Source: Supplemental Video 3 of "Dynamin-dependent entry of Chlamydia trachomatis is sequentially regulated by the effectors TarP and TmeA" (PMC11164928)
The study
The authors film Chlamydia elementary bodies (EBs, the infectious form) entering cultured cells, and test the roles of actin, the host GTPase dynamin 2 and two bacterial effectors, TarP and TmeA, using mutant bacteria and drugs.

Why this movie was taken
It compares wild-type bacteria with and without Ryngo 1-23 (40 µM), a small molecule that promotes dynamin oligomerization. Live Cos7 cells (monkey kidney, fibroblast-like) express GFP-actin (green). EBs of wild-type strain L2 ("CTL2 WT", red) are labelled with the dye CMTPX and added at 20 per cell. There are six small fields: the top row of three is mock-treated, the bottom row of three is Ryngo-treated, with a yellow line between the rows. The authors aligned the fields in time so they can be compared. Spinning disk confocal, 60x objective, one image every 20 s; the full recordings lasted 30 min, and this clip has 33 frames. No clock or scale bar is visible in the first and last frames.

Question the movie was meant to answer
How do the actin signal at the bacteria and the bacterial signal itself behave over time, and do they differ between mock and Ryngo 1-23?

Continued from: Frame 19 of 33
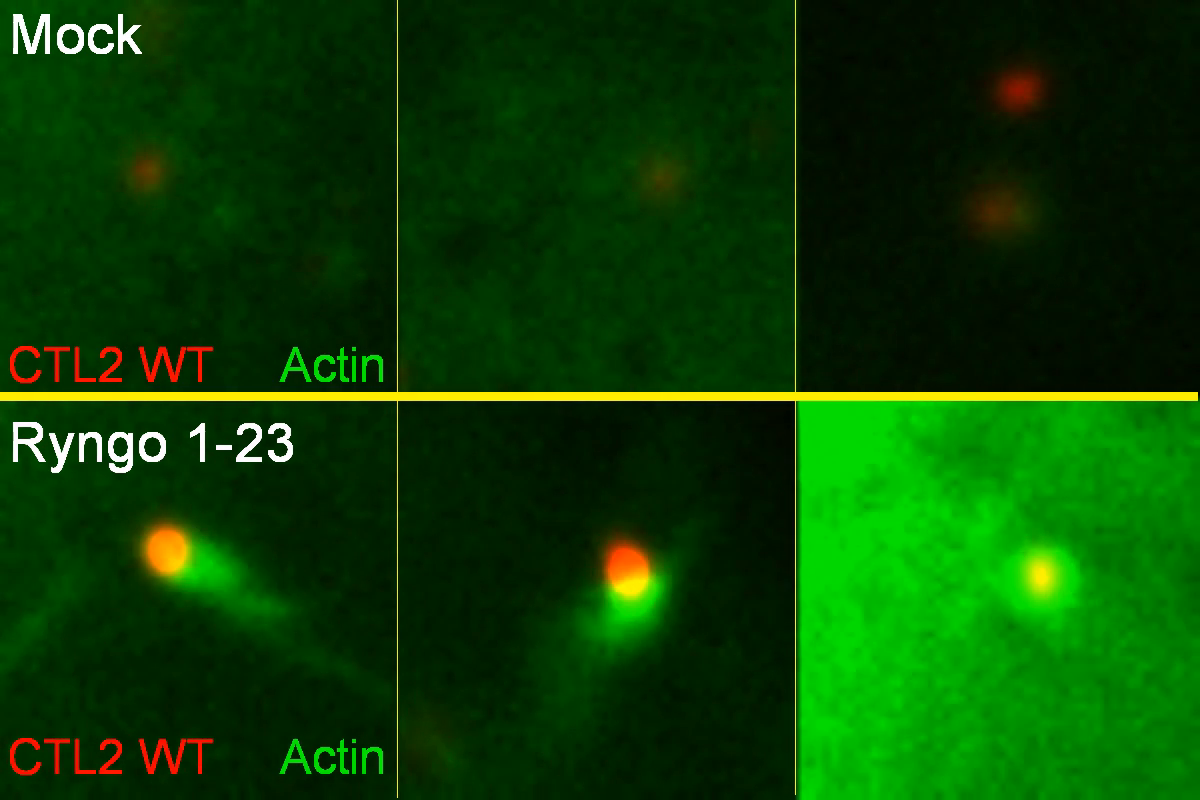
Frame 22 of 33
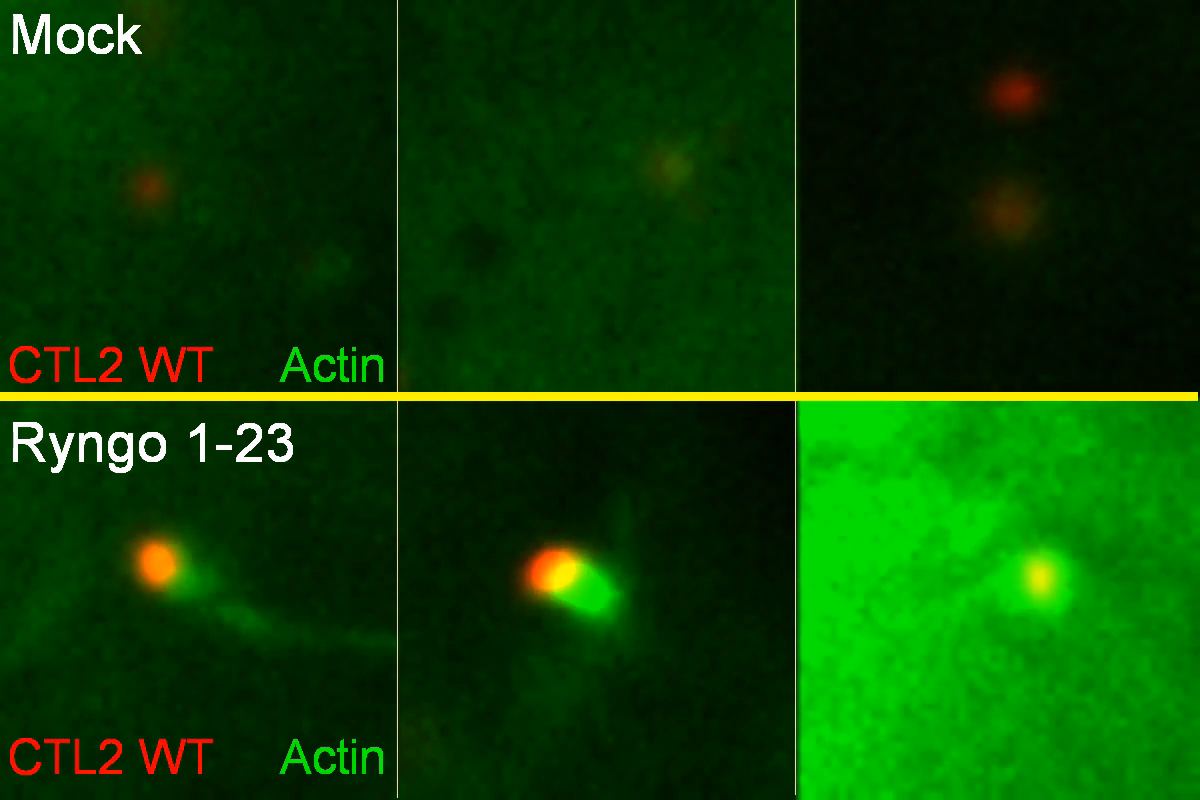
At the second Ryngo-treated EB, actin assembly is not winding down but is being renewed. Its flank actin compacts into a bright, comet-like mass as the old splayed actin fades. The actin swings round to stay behind the bacterium as the EB turns and speeds up. The offset between them equals or exceeds each 20 s step, so a channel delay of a few seconds cannot explain it. Local Arp2/3-driven growth is probably pushing the EB or its membrane, though an EB carried on a moving protrusion would look alike.

The first Ryngo EB keeps disassembling its flank patch, and the tail thins to a curved strand, but clear GFP-actin remains over the bacterium itself. CMTPX weakens only modestly, so this EB keeps both signals well after the mock EBs have lost most of theirs. The third retains its collar, slightly weaker.

The mock EBs stay dim. The second regains a small actin spot, about a fifth of its earlier peak, and the third keeps its faint halo; neither mounts a second full response. Persistence with Ryngo therefore seems to include both slow dismantling and strong re-assembly, varying between bacteria.

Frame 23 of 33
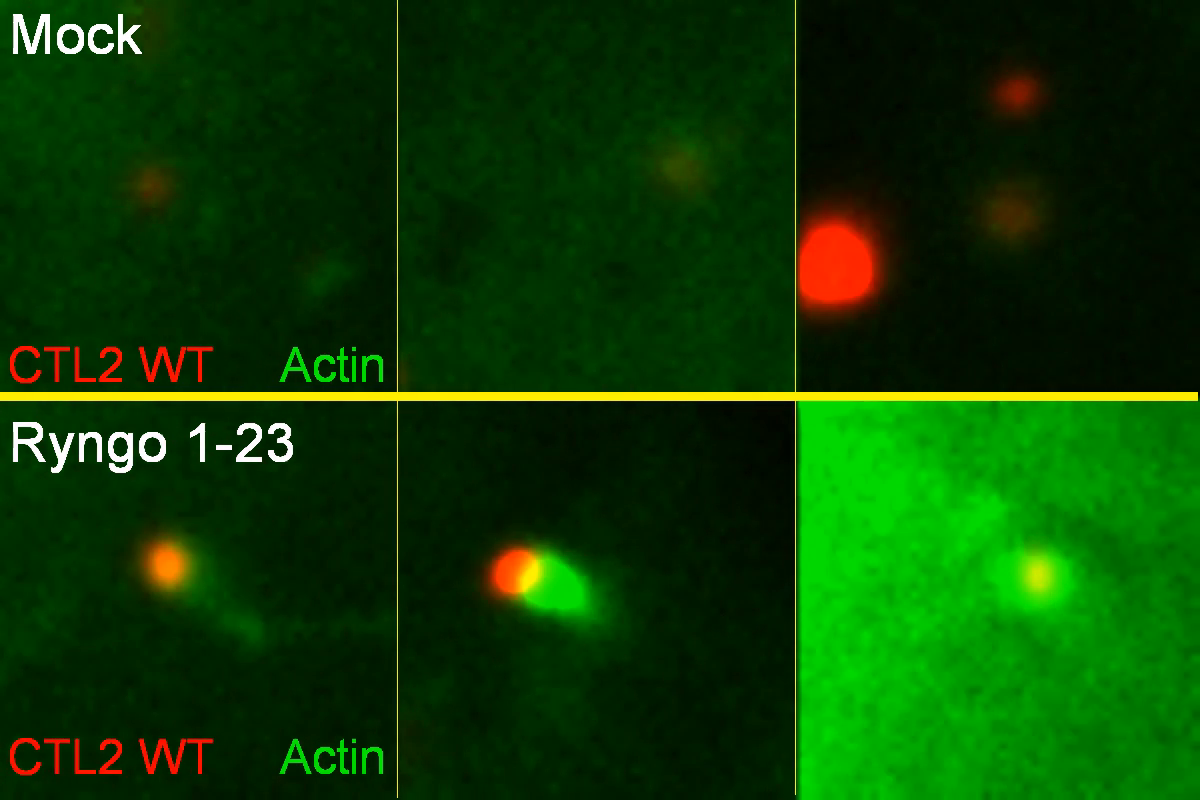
Actin at the second Ryngo-treated EB keeps travelling with the bacterium. The EB moves most of its own width in 20 s, while its bright GFP-actin mass follows slightly behind, so their overlap shrinks. Because little actin is left behind, the mass is either rebuilt at the EB and dismantled at its fading rear, or carried along on a moving protrusion. The actin again lies close to where the bacterium was one interval earlier; a channel delay would need to last nearly the whole 20 s to produce this.

Disassembly continues at the first Ryngo EB, where the flank actin almost vanishes, the strand fades and CMTPX dims modestly, leaving actin concentrated over the bacterium. The third keeps its collar unchanged.

The second mock EB still holds its small actin spot and the third its faint halo, without a further burst. A large, intense CMTPX object newly appears in the third mock field, probably an EB clump drifting in; with no actin there yet, it is not evidence of entry.

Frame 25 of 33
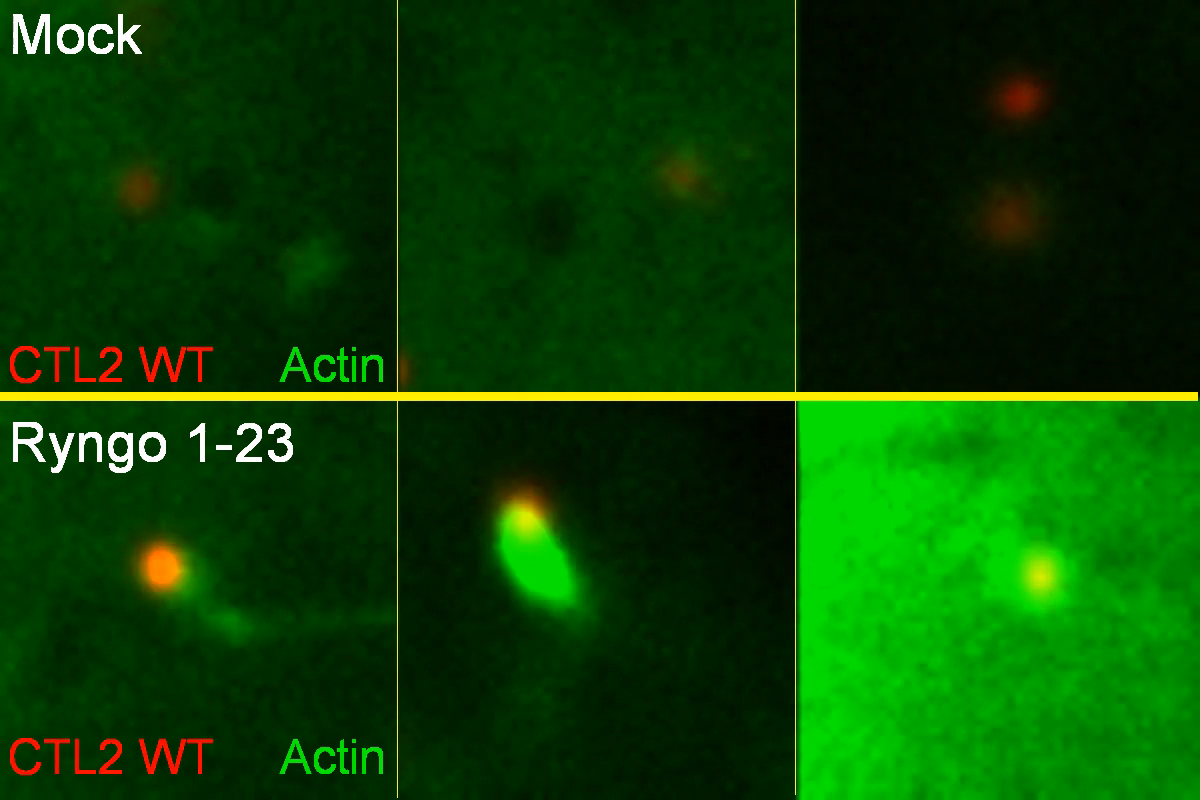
Actin at the second Ryngo-treated EB is still growing and catches up with the bacterium. The EB turns and advances about half its own width, leaving its actin mass behind with little overlap. Over the next 20 s the mass grows and lengthens into a comet whose front reaches the EB. Because overlap increases while the EB keeps moving, a fixed channel delay explains this poorly; assembly near the bacterium, or carriage on an actin-rich protrusion, fits better. CMTPX nearly halves in that last step, perhaps from inward movement or loss of focus, but this EB has dimmed and recovered before, so uptake cannot be called yet.

The first Ryngo EB stays bright, and its tail brightens slightly; the whole field brightens with it, so better focus rather than new assembly may be the reason. The third keeps its collar and its CMTPX with little change.

The mock EBs remain dim, and the second's small actin spot begins to fade; a faint actin patch growing in the first field lies away from its EB. The large CMTPX object in the third field is gone within 20 s, so it probably never attached.

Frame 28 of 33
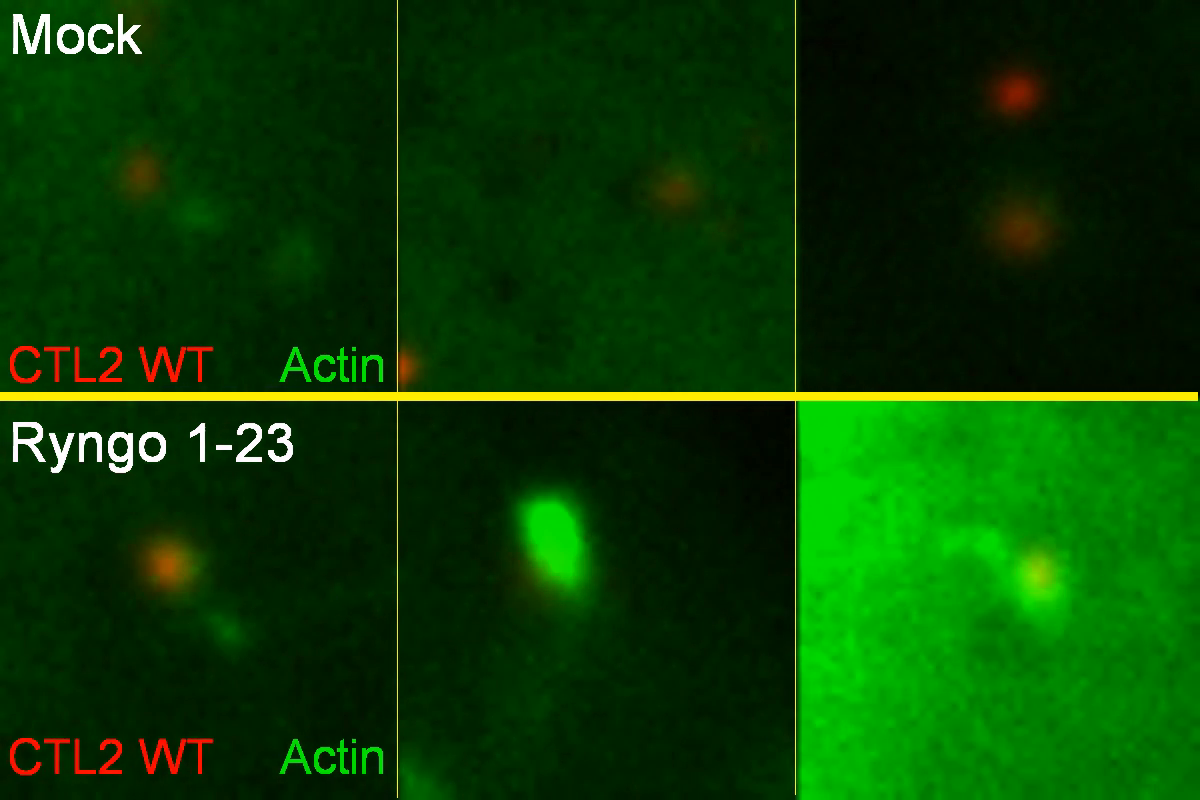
The Ryngo-treated EBs now diverge. The first loses CMTPX and actin together: it is still bright after 20 s, then its CMTPX falls by about half over the next 40 s as its thin actin strand vanishes and only a faint patch remains. The surrounding GFP-actin dims by about two fifths in the same frames, so a focus shift accounts for much of this, and lasting inward movement cannot be read from it.

The second EB's CMTPX falls by more than half within 20 s while its comet shortens into a dense mass over the bacterium, and it keeps fading. A faint CMTPX spot then emerges at the former rear, suggesting the EB has reversed beneath or within persistent actin rather than completed a clean cycle. The third grows a new curved actin arm from its collar, so its actin is not simply winding down; its CMTPX drops by about a third.

The mock EBs stay dim. Two small actin patches near the first, one brightening slightly, remain separate from it. Strong renewed entry actin is still seen only with Ryngo.

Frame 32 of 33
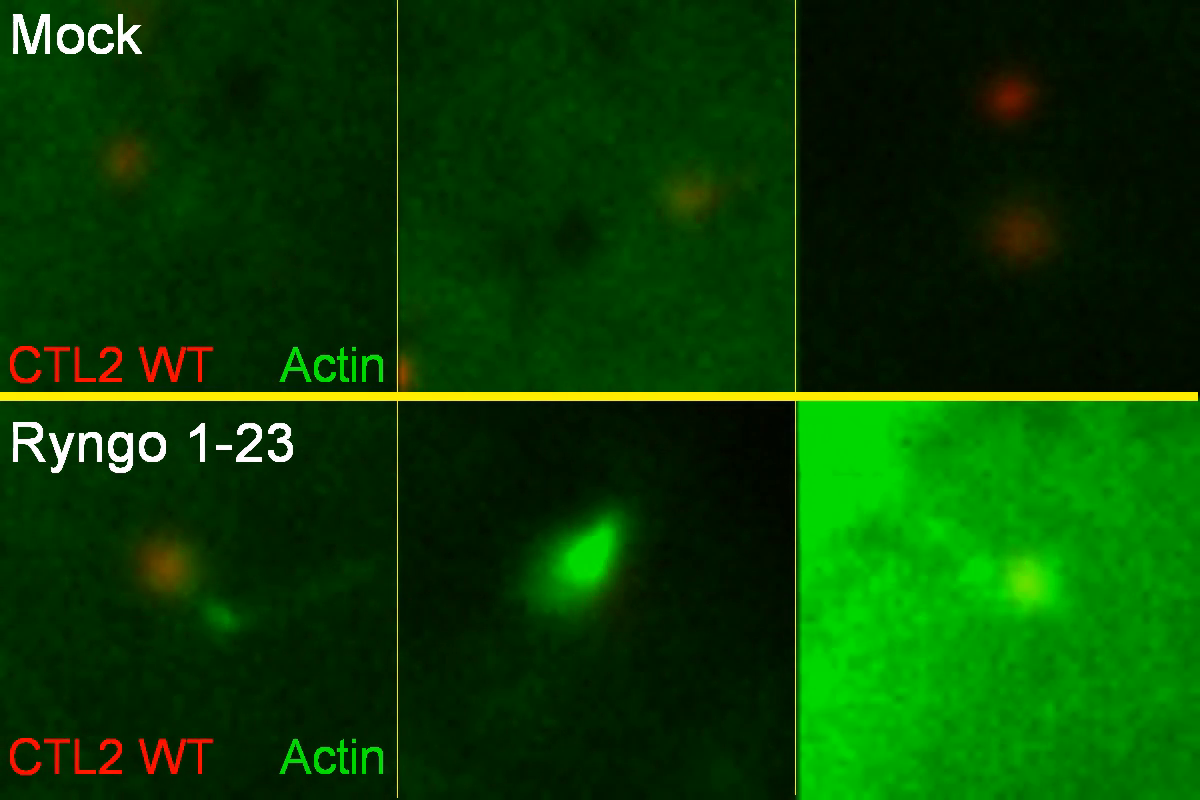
Entry actin persists at all three Ryngo-treated EBs but keeps remodelling. At the second, the dense actin mass shrinks and tapers, leaving a weaker trailing skirt, so disassembly now seems to outpace assembly. A faint CMTPX spot shifts from one flank, across the top, to the opposite flank over 80 s. The EB is probably circling under or within the actin, too dim to track surely; uptake remains unproven.

The third EB's curved arm breaks down within about a minute, leaving actin compacted over the bacterium. Its CMTPX weakens relative to actin, so the EB may be sinking in, or its actin cup closing. The first EB's CMTPX partly recovers and its thin strand reappears within 20 s, as expected after a brief focus dip, before CMTPX dims again with less change in the surroundings.

The mock EBs stay dim without a second burst of actin, the third still within its faint halo, and the patches near the first disappear. The contrast supports prolonged or repeated actin assembly with Ryngo, though single-plane imaging of three EBs per group cannot establish the mechanism.

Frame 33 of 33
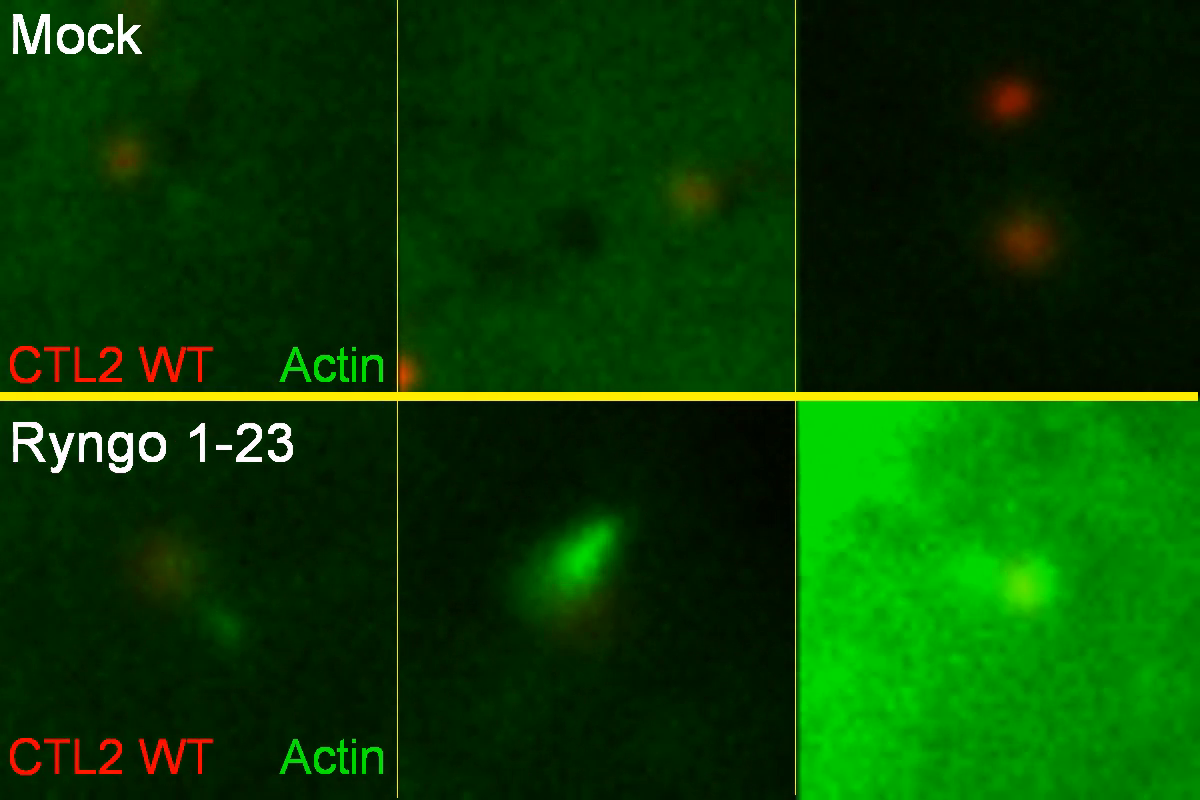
Entry actin at the second Ryngo-treated EB is being dismantled faster than it is rebuilt. Over the last 20 s its GFP-actin mass dims and narrows to a tapered streak, and a faint, broad CMTPX spot emerges at the lower flank. The bacterium is therefore probably still beside or beneath the actin, shifting out from under it, and out of focus. The first Ryngo EB loses more than half of its remaining CMTPX while its short actin strand weakens; its surroundings dim less, which fits inward movement with some focal drift. The third keeps compact actin over the bacterium as its CMTPX fades.

The mock EBs remain weak spots without a second burst. Overall, each mock EB shows one main actin rise and collapse with early CMTPX dimming, leaving only faint residual actin at the third and a small brief return at the second. With Ryngo, actin lasts longer, remodels or returns strongly, and CMTPX stays bright longer. Excess dynamin oligomerization may disturb actin turnover or delay completion of entry, but dynamin is not imaged, dimming alone does not prove uptake, and three EBs per group cannot separate these.

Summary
*Chlamydia* EBs bind the host surface and inject TarP and TmeA, which drive Arp2/3 actin assembly that helps the membrane engulf them; dynamin 2 probably helps complete uptake (PMC12203932). Effectors and dynamin are not visible here, only GFP-actin and CMTPX.

Times run from the aligned start. Actin gathered at Ryngo-treated EBs by 1-2 min and at the second and third mock EBs by 2-3 min. These two mock EBs lost most of their actin by 4:20. The first mock EB built actin slowly, peaked at about 4:20-4:40 and was clear by 6:00. The third kept a faint actin halo, and the second regained a small spot at about 6-8 min. All three remained as weak, broadened CMTPX spots, consistent with engulfment and movement out of the focal plane.

With Ryngo, actin kept remodelling to the end (10:40). The first EB's patch thinned to a strand by about 7 min, with actin left over the bacterium until about 9 min. The second lost one actin mass and built another, comet-like at 8:00. The third kept compact actin. CMTPX stayed strong longer, with lasting falls to half at about 8-9 min against about 3-5 min in mock.

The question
The movie answers partly. Each mock EB has one main actin response, lasting roughly 2-4 min and above half its peak for 1-2 min, and its CMTPX dims around actin loss (frames 10-19). With Ryngo, actin lasts longer, remodels or returns strongly, and CMTPX dims later and less steadily (frames 10, 19, 25, 33). Frame 19 shows the contrast best; frame 25 shows renewed actin.

Faster recruitment with Ryngo cannot be judged, because the authors aligned the fields by the start of actin recruitment. Three selected EBs per group, unequal GFP-actin levels, saturated display and a single focal plane limit the comparison. CMTPX at the first and second Ryngo EBs also rises and falls, partly with focus, so dimming cannot prove uptake. Slow turnover, repeated assembly and delayed internalization remain possible. The drug does not prolong entry in every setting: in the companion movie of TmeA-lacking EBs, the three Ryngo-treated EBs lose actin and bacterial signal within minutes, and Ryngo is reported to restore normal internalization time to that mutant (PMC12203932).

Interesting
1. The second Ryngo EB moves with actin trailing behind it (frames 22-25), close to where the bacterium was one interval earlier. Brief focus dips elsewhere in the movie hit both channels in the same frame, which argues against a whole-interval channel delay. Actin assembly may be propelling the EB or the membrane around it, but a moving protrusion would look alike. Confidence: moderate for co-movement, low for propulsion. Test: simultaneous two-channel imaging with a membrane marker, actin photobleaching and acute Arp2/3 inhibition.

2. In the third mock field, an EB stays near the responding EB, bright and without clear actin (frames 10-33). It may have failed to secrete effectors, or be stuck to glass; the authors report that most EBs still outside at later times are inert in this way. Its CMTPX declines only modestly, which argues against bleaching as the cause of its neighbour's dimming. Confidence: moderate. Test: effector-translocation reporter, outside-only EB staining and z-stacks.

3. A thin actin strand runs from the first Ryngo EB for minutes, outlasting its dense patch (frames 14-25). It could be a filopodium, a retraction fibre or dynamin-bundled actin. Confidence: high that it exists, low on identity. Test: label dynamin 2, fascin and membrane, and count strands with and without drug.

